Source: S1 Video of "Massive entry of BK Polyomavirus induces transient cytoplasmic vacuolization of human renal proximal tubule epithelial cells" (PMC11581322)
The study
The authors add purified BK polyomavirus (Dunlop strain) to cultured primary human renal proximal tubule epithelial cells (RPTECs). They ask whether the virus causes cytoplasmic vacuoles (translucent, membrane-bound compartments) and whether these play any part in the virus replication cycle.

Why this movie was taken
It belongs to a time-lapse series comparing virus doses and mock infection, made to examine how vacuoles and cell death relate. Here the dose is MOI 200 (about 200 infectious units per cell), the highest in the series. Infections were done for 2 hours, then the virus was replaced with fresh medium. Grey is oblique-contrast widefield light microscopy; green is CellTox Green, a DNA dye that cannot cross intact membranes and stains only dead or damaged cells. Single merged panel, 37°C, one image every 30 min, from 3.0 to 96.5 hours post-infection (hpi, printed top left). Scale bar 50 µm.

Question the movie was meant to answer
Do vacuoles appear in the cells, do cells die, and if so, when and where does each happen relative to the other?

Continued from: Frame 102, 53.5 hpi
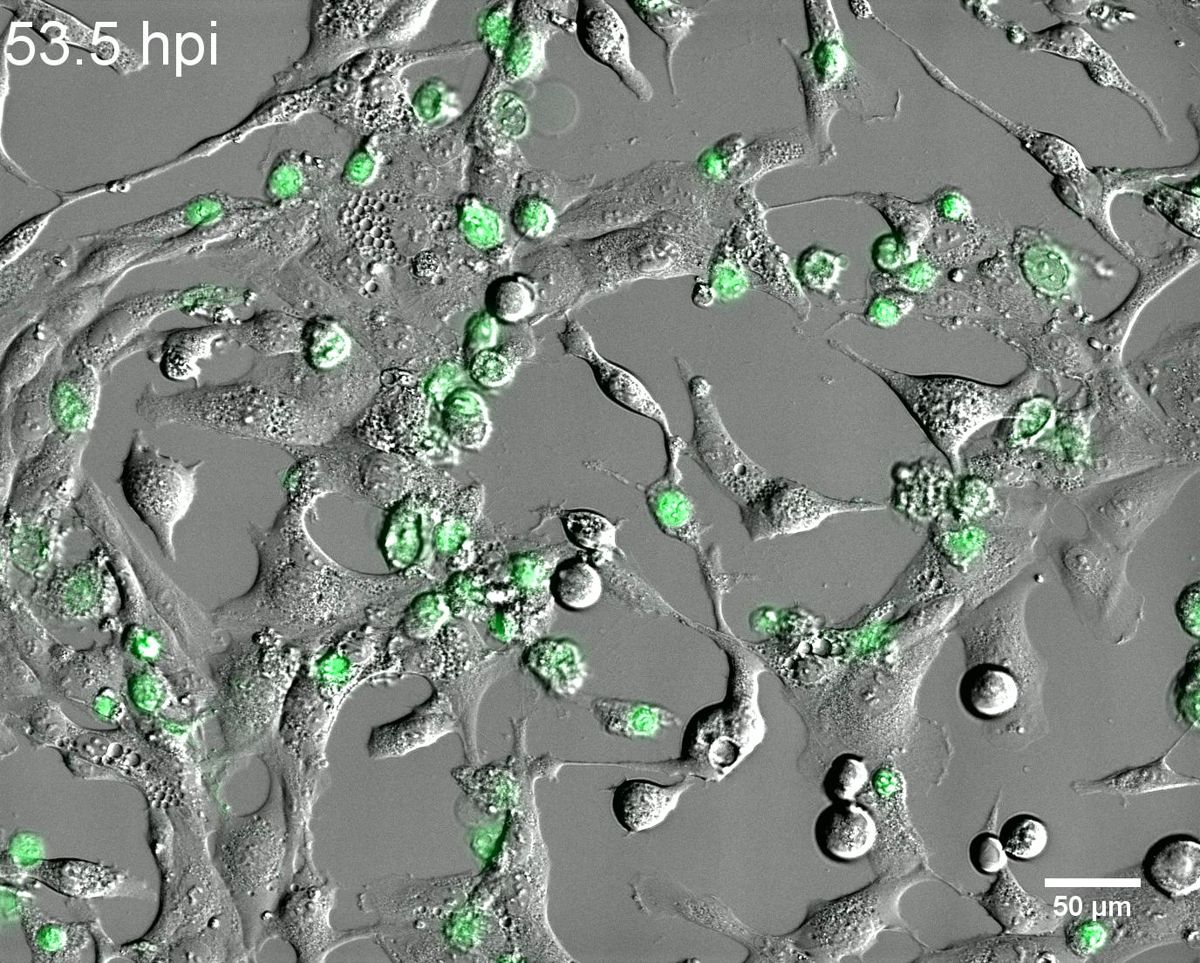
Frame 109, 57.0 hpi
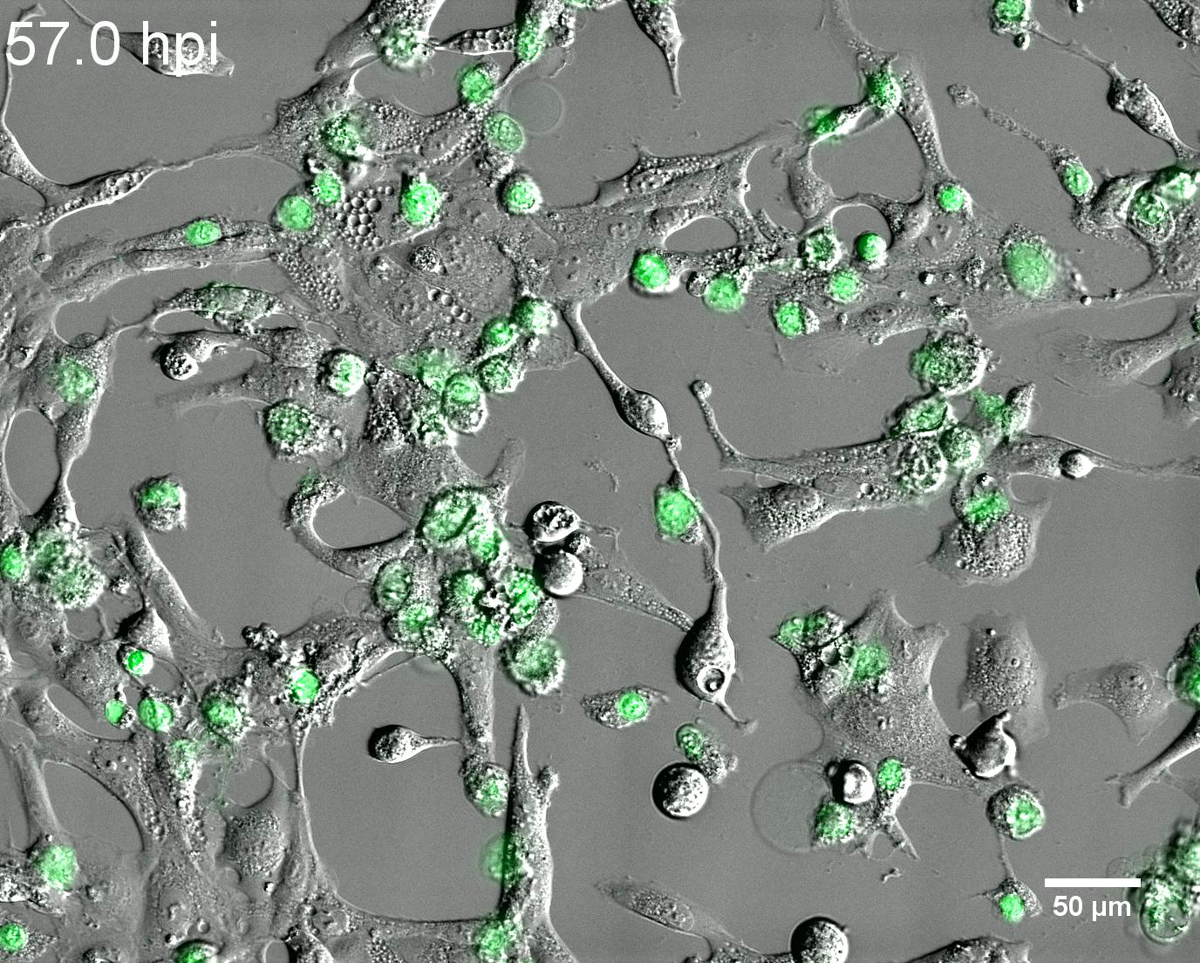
Death continues at about the same fast pace as over the previous few hours, with over sixty CellTox-stained bodies, and its two routes now look less separate. In a close pair of spheres, the larger stays smooth until 55.0 hpi, is blebbing by 56.0, and by 56.5 stains beside a thin membrane balloon that reaches about 50 µm at 57.0. Apoptosis-like blebbing can therefore end in osmotic ballooning and lysis, so such balloons are weak evidence for a separate lytic route. A triangular cell also rounds, blebs and stains within about 2.5 h. By contrast, an attached cell retracts and stains between 56.5 and 57.0.

Rounding is reversible in some cells: a smooth sphere lying on a flat neighbour flattens from about 55 hpi and extends processes by 57.0, unstained. This could be recovery of adhesion or exit from mitosis, though no sister is visible.

The honeycomb cell keeps its vacuoles and excludes the dye throughout, as does the migrating cell carrying its enclosed body. Late vacuolation is thus compatible with hours of survival. Survivors meanwhile lose contacts, leaving isolated, spiky islands.

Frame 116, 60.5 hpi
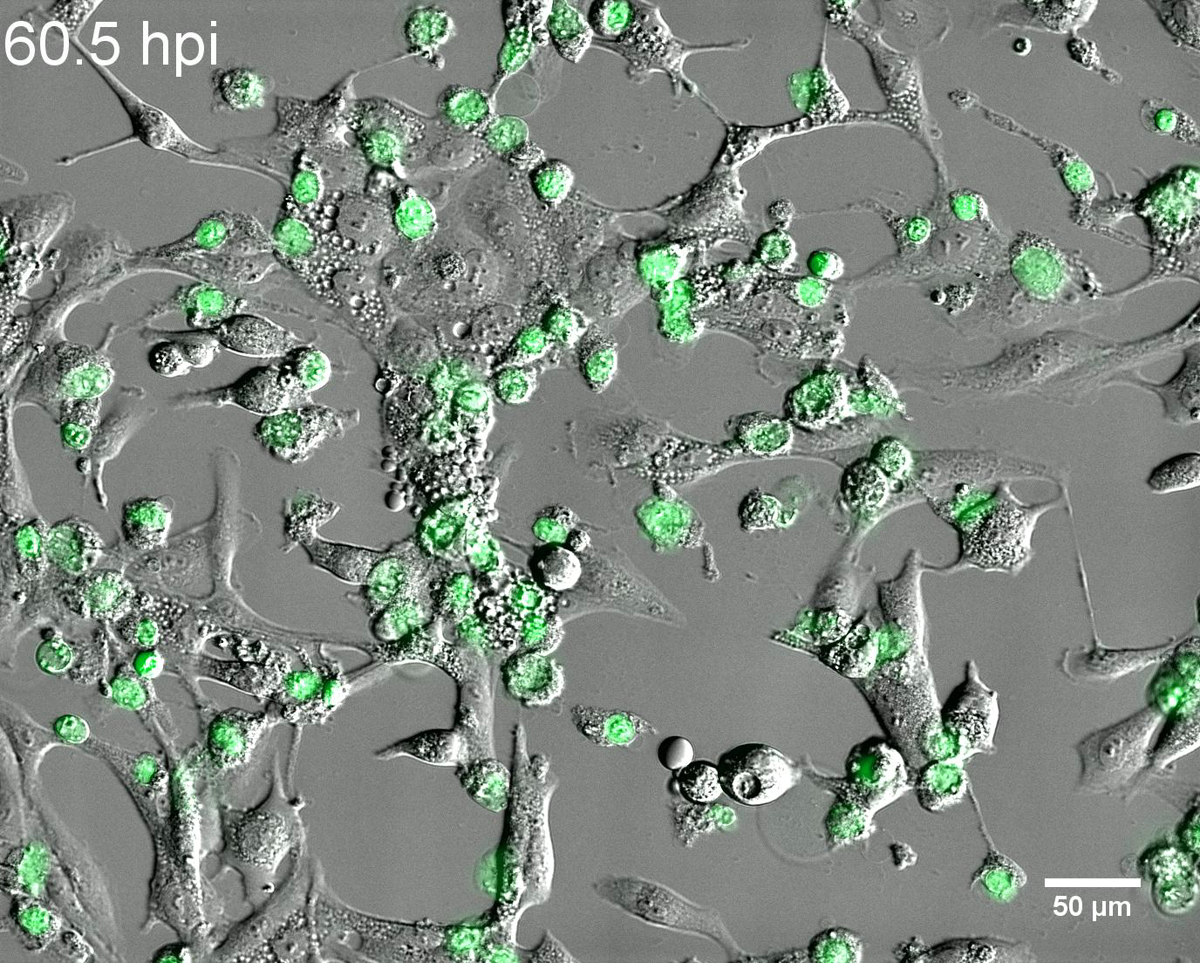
Death continues to remove cells, with about eighty CellTox-stained bodies now, up from over sixty. In the upper left, one cell is a smooth, unstained sphere at 59.0 to 59.5 hpi, blebs by 60.0 and stains by 60.5, again consistent with apoptosis passing quickly into membrane failure. Elsewhere, a granular cell retracts from 58.0, stays unstained at 59.0, and by 59.5 is a collapsed remnant trailing a CellTox-positive wisp, probably DNA spilling through the ruptured membrane. If it held virions, such rupture would release them too.

Large surface blebs can precede staining. A flat cell between two corpse clusters erupts into bubbles between 60.0 and 60.5, mostly without staining; they are probably blebs, though sudden vacuolation is possible.

Late-vacuolated cells are diverging. The migrating cell carrying an enclosed body detaches and rounds by 59.0, its inclusion intact, but still excludes the dye. The honeycomb cell remains attached and unstained, its vacuoles less tightly packed around a now-visible nucleus. Vacuole load therefore still does not predict when membranes fail.

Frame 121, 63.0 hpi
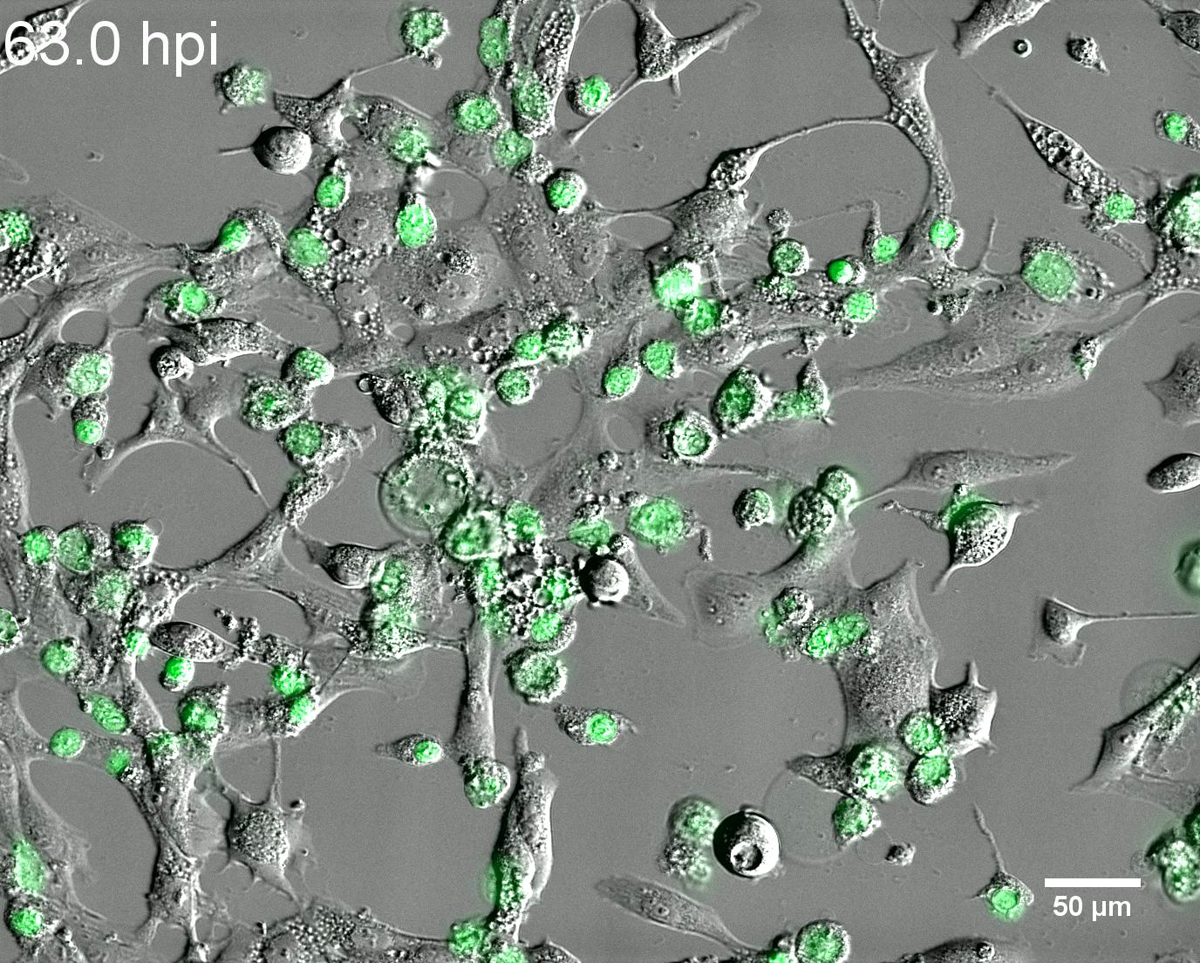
Cells keep dying, though more slowly than around 55 hpi, and the flat cell that erupted into bubbles by 60.5 hpi now shows its outcome. By 61.0 it has given way to a balloon nearly 50 µm wide that encloses granules and weak CellTox signal, and it stays that way through 63.0. This favours surface blebbing over sudden vacuolation: the bubbles probably merged as ion control failed and water entered. Elsewhere a spindle cell contracts by 61.5 and stains by 62.0, while another rounds by about 61.5, blebs and is stained by 63.0.

The rounded cell with the enclosed body still excludes the dye, although the small spheres touching it stain by 61.0. Close contact with dying cells is therefore not immediately lethal.

Survivors remain active. Two flat cells push broad lamellae into cleared gaps, one of them apparently with fewer vacuoles as it spreads. An unstained, elongated cell already packed with vacuoles several micrometres wide migrates in from the field edge at about 61.5 to 62.0 and reaches a corpse by 62.5, so a heavy late vacuole load does not stop a cell from crawling.

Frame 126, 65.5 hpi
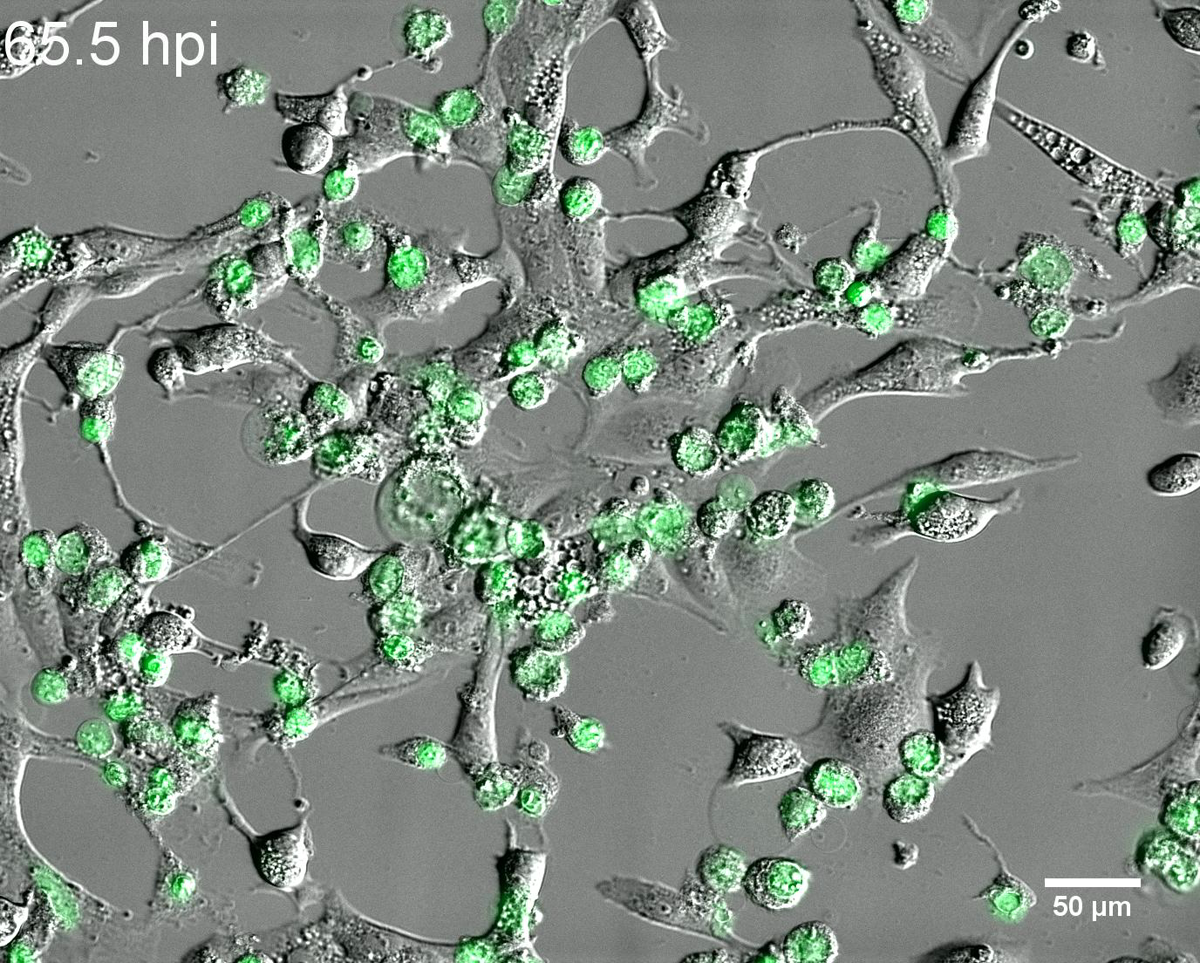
The cell carrying the enclosed body has now died, ending a long rounded phase with an abrupt membrane failure. It has been a sphere since about 59.0 hpi and still looks smooth and excludes CellTox Green at 64.5. By 65.0 it is a granular, stained body with no recognisable inclusion. Rounding and permeabilisation are thus separable by nearly six hours, so the final step probably reflects a sudden loss of energy or ion control. Whether its inclusion contributed cannot be told. A spindle cell below the central cluster collapses and stains between 64.5 and 65.0 without large vacuoles, so large vacuoles again are not required.

Survivors are losing adhesion: broad cells retract into narrow strands, widening gaps in the sheet, and a broad, flat cell at the right contracts into an unstained spindle. Meanwhile the elongated, vacuole-filled cell at the upper right stretches out, its vacuoles aligned along its length, and still excludes the dye. Late vacuolation therefore remains compatible with active shape change.

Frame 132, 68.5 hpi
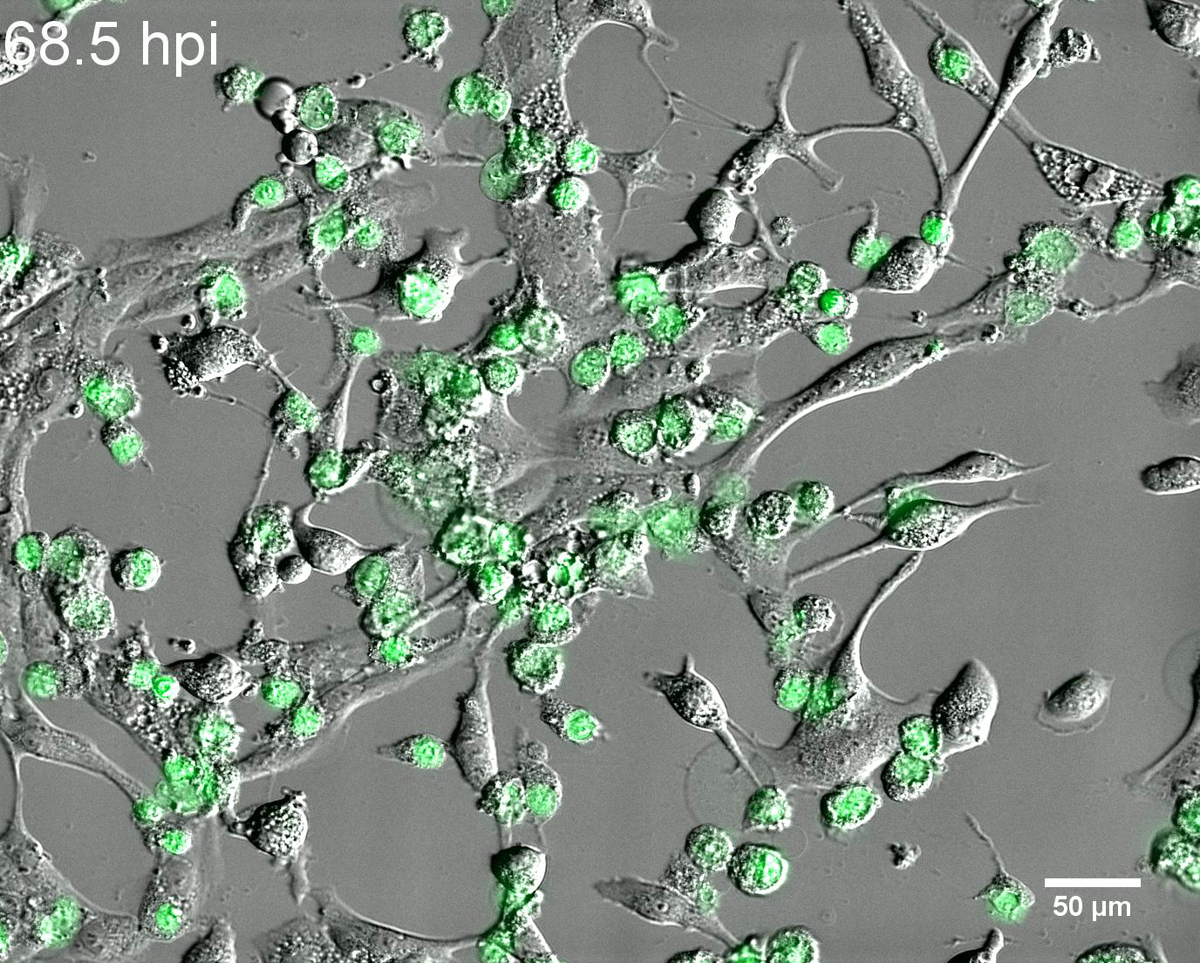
Killing slows in this interval, while the surviving cells remodel: few new CellTox-positive bodies appear, although overlapping or lost corpses could hide some deaths. At the left, strand-like cells flatten again and push lamellae into the gap. An isolated ovoid cell at the right migrates roughly 50 µm and forms a thin spread rim, so retraction is not always a step toward death. By contrast, the broad cell at lower right contracts, drawing its upper edge into a curved arm, without staining.

Near the central corpses, the outline of the granular balloon fades from about 67.0 hpi, but its weak CellTox signal stays in place at much the same strength. The lysed cell has therefore not clearly dispersed; it may have softened, or neighbours may be moving across its edge. At upper left, a long-lived smooth sphere becomes several smooth spheres between 68.0 and 68.5, still unstained, more like blebbing than division.

The elongated vacuolated cell shortens and broadens, some vacuoles now larger and irregular, probably through fusion. It still excludes the dye, extending the separation between late vacuolation and membrane failure.

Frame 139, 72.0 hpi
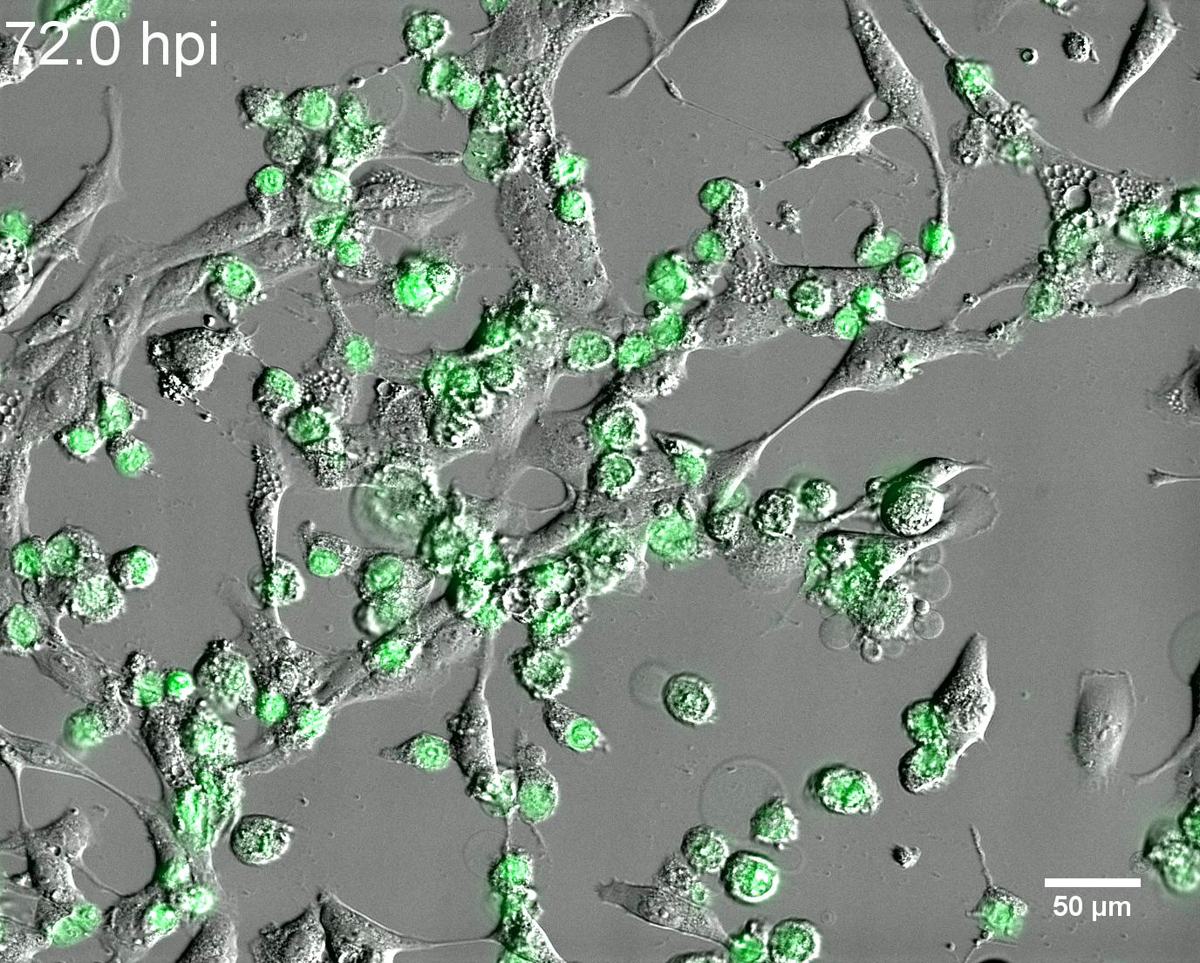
Death picks up again after the lull, and the broad cell at lower right shows a full course. It is still an attached, stretched body at 70.0 hpi, becomes a smooth sphere about 35 µm wide by 71.0, and still excludes CellTox Green at 71.5. By 72.0 a granular, stained mass ringed by clear membrane bubbles has replaced it. Loss of adhesion therefore took an hour or less and final membrane failure under 30 min, probably as ion control collapsed and water entered. A nearby compact cell rounds by 70.0 and is stained beside a thin balloon by 71.0. At upper right, a spindle cell collapses into a blebby clump between 71.0 and 71.5.

The smooth spheres at upper left are gone by 69.5, with stained bodies in their place, supporting blebbing before death over division. The granular balloon near the central corpses shows its round outline again by 72.0, weakly stained as before, so a lysed cell can persist for more than ten hours without dispersing.

Late vacuolation meanwhile advances in attached, unstained cells: one at upper centre now holds a coarser honeycomb, and the elongated vacuolated cell survives, more spread. The isolated cell at right spreads a broad lamella, trailing retraction fibres, so some survivors remain motile.

